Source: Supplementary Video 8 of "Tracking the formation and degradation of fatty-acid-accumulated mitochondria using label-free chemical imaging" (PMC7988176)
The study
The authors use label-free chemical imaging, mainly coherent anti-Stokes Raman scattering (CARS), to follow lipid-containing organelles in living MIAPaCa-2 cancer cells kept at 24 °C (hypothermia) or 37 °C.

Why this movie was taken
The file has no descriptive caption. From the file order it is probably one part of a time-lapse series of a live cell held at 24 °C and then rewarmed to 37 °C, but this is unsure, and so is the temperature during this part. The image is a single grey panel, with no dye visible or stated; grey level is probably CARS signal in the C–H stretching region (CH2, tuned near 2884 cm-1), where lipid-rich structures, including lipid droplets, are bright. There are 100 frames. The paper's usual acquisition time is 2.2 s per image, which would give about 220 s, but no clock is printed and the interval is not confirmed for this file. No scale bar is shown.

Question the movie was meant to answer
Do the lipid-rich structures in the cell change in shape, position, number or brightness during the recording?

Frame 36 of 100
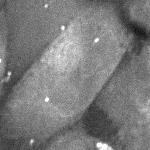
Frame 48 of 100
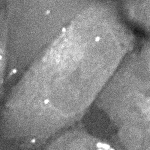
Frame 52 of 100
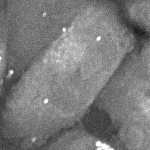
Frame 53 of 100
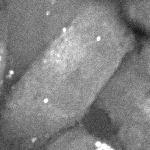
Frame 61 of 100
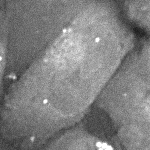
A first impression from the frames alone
Several separately noted faint spots may be one droplet making the longest net journey in the movie. Seen: a small spot is faint near the top of this cell around frames 26-29 and clear by frames 32-36. Spots then lie successively deeper in frames 43, 48, 54-57, 66-68, 74, 77, 80 and 85, and close to the flank in frames 88-94. Joined up, they give a net travel of roughly six or more droplet widths, mostly one way, with pauses, sideways jumps and short reversals. The notes and summary treated these as local steps plus spots entering the plane, and concluded against committed transport. Established: droplets and endolysosomes can move along microtubules in bursts with reversals. Inference: if this is one body, it shows biased long-range transport or cortical flow, while the central cell's droplets stay confined. The weak point is identity: the spot fades nearly to background around frames 60-63, and the faint mark deeper in the cell in frame 61 does not sit smoothly on the track.

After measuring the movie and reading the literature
One lipid speck wanders across a neighbouring cell
The faint spots noted in different frames are probably one small fat-rich speck that wanders about six micrometres across a dim neighbouring cell, mostly in a way that cannot be told from random wandering, with perhaps one or two short directed runs.

This concerns one spot in one cell in one movie. The tests that would settle mechanism, fast volumes with a microtubule label and drug, cannot be done from this file.

A small lipid-rich speck crosses the dim cell bordering the central MIAPaCa-2 cell. It was linked in 77 of 80 frames from frame 21 to 100, with negligible stage drift. It enters faintly at upper left, moves sideways, brightens by frame 32, moves inward, dims from frame 58 and ends near the flank. From frame 32 to 82 it moves a net 29.4 px, about 6 µm by the published scale bar, the largest net movement among long-lived tracks here (next 13.5 px). Injected static spots of similar brightness appear to move only 0.2-0.4 px.

That it is one body is well supported in frames 31-57, where one bright spot dominates. Later it is probable, not proven. The dim half links better than shuffled frames, but a simulated relay of local spots scores almost the same (215 against 220). The real steps are broad rather than local with a few jumps, and positions are continuous through the fade, which favours one moving body. The deeper mark at frames 60-61 coexists with it and does not belong.

Direction is mixed. Against biased transport, step directions have no overall memory, net travel has p mostly 0.04-0.10 under random walks, and it stalls from frame 77. A spot entering at the image edge can also only be seen moving inward. For some directed motion, frames 24-32 form a straight run of 26 px, with p about 0.02 after scanning all window lengths, and two segments show raised exponents (1.21 and 1.35, p about 0.03, uncorrected). One short motor-driven burst is plausible; sustained transport or flow is not shown. The bright flank body moves only 5 px, which speaks against flow.

With a stricter matched tracker, several spots in other movies, and one here, move as much or more over ten frames, so exceptional mobility is not claimed. None of four independent movies shows the same journey; one has a lesser wanderer on the same boundary. Video 9 duplicates this file.

Fig 4D at 1560 s matches frame 1, after rewarming. The paper follows four other organelles and, in what I read, does not mention this speck. Mixed random and directed droplet motion is already documented. This is a real but ordinary observation.

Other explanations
1. Several spots joined by the tracker. For: dimming, gaps, second mark at 60-61, and a simulated relay scores 215 against the real 220. Against: continuous positions and broad steps rather than local dwell plus jumps. Probability 0.2 for frames 31-82, 0.35 for the whole track.
2. Sustained microtubule transport. For: net 29.4 px, y steps 31 positive and 19 negative (t 2.3, post hoc), raised exponents in two segments. Against: no mean turning correlation, net travel p mostly 0.04-0.10, stall after frame 77. Probability 0.1.
3. Cortical or bulk flow. Against: the bright body on the flank moves only from (64,25) to (64,30) in 100 frames. Probability 0.03.
4. Drift, noise or decoding fault. Against: drift at most 0.1 px and static injected spots stay within 0.4 px. Probability below 0.02.
5. Particle in medium over or beside cells. Against: region grey 123 against 79 and 69 in dark gaps; motion slower than I expect in water (inference). Probability 0.07.

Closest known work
Nearest: PMC13400741 (passages opened): label-free Raman tracking of droplets in live cells, with directed (exponent 1.34), Brownian-like (0.97) and confined (0.57) tracks, including runs of several micrometres. Same: spread of behaviours and length scale. Differs: many 3D tracks; here one 2D track after rewarming. What is left as new: only this single instance in a rewarmed MIAPaCa-2 culture.
PMC10582609 (passages opened): droplets alternate between confined states and faster movement along microtubules in starved cells. Similar pattern; fluorescent label, different stress.
PMC8122965 (passages opened): restricted, directed and random droplet motion in astrocytes.
PMC13722699 (passages opened): infrared tracking, D 10^-3 to 10^-2 µm2/s^alpha, heterogeneous; other time scale.
PMC7988176 (source, opened): same recording; reports shape change of four other organelles.
PMC4976208 (search abstract only): microtubule-associated droplets and dynein in COS1 cells.

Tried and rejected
Withdrawn: the earlier argument that linking score shows identity (a relay simulation reaches 215), and the claim that the spot is about 6 times more mobile than all others. Under a matched stricter tracker (frames 32-57) it has lag-1 MSD 5.3 but lag-10 only 31 px2, against 48 and 42 for S6 spots, 37 in Video 3 and 38 for a short left-edge track here. So high mobility at longer lags is not unique; only the net journey is.
Rejected: stage drift; localisation noise; frame 61 deep mark as part of the track; Video 9 as a repeat; bulk flow. Sustained one-way transport: not established.
Not run: fast volumes, microtubule label, nocodazole; none is possible from this file.

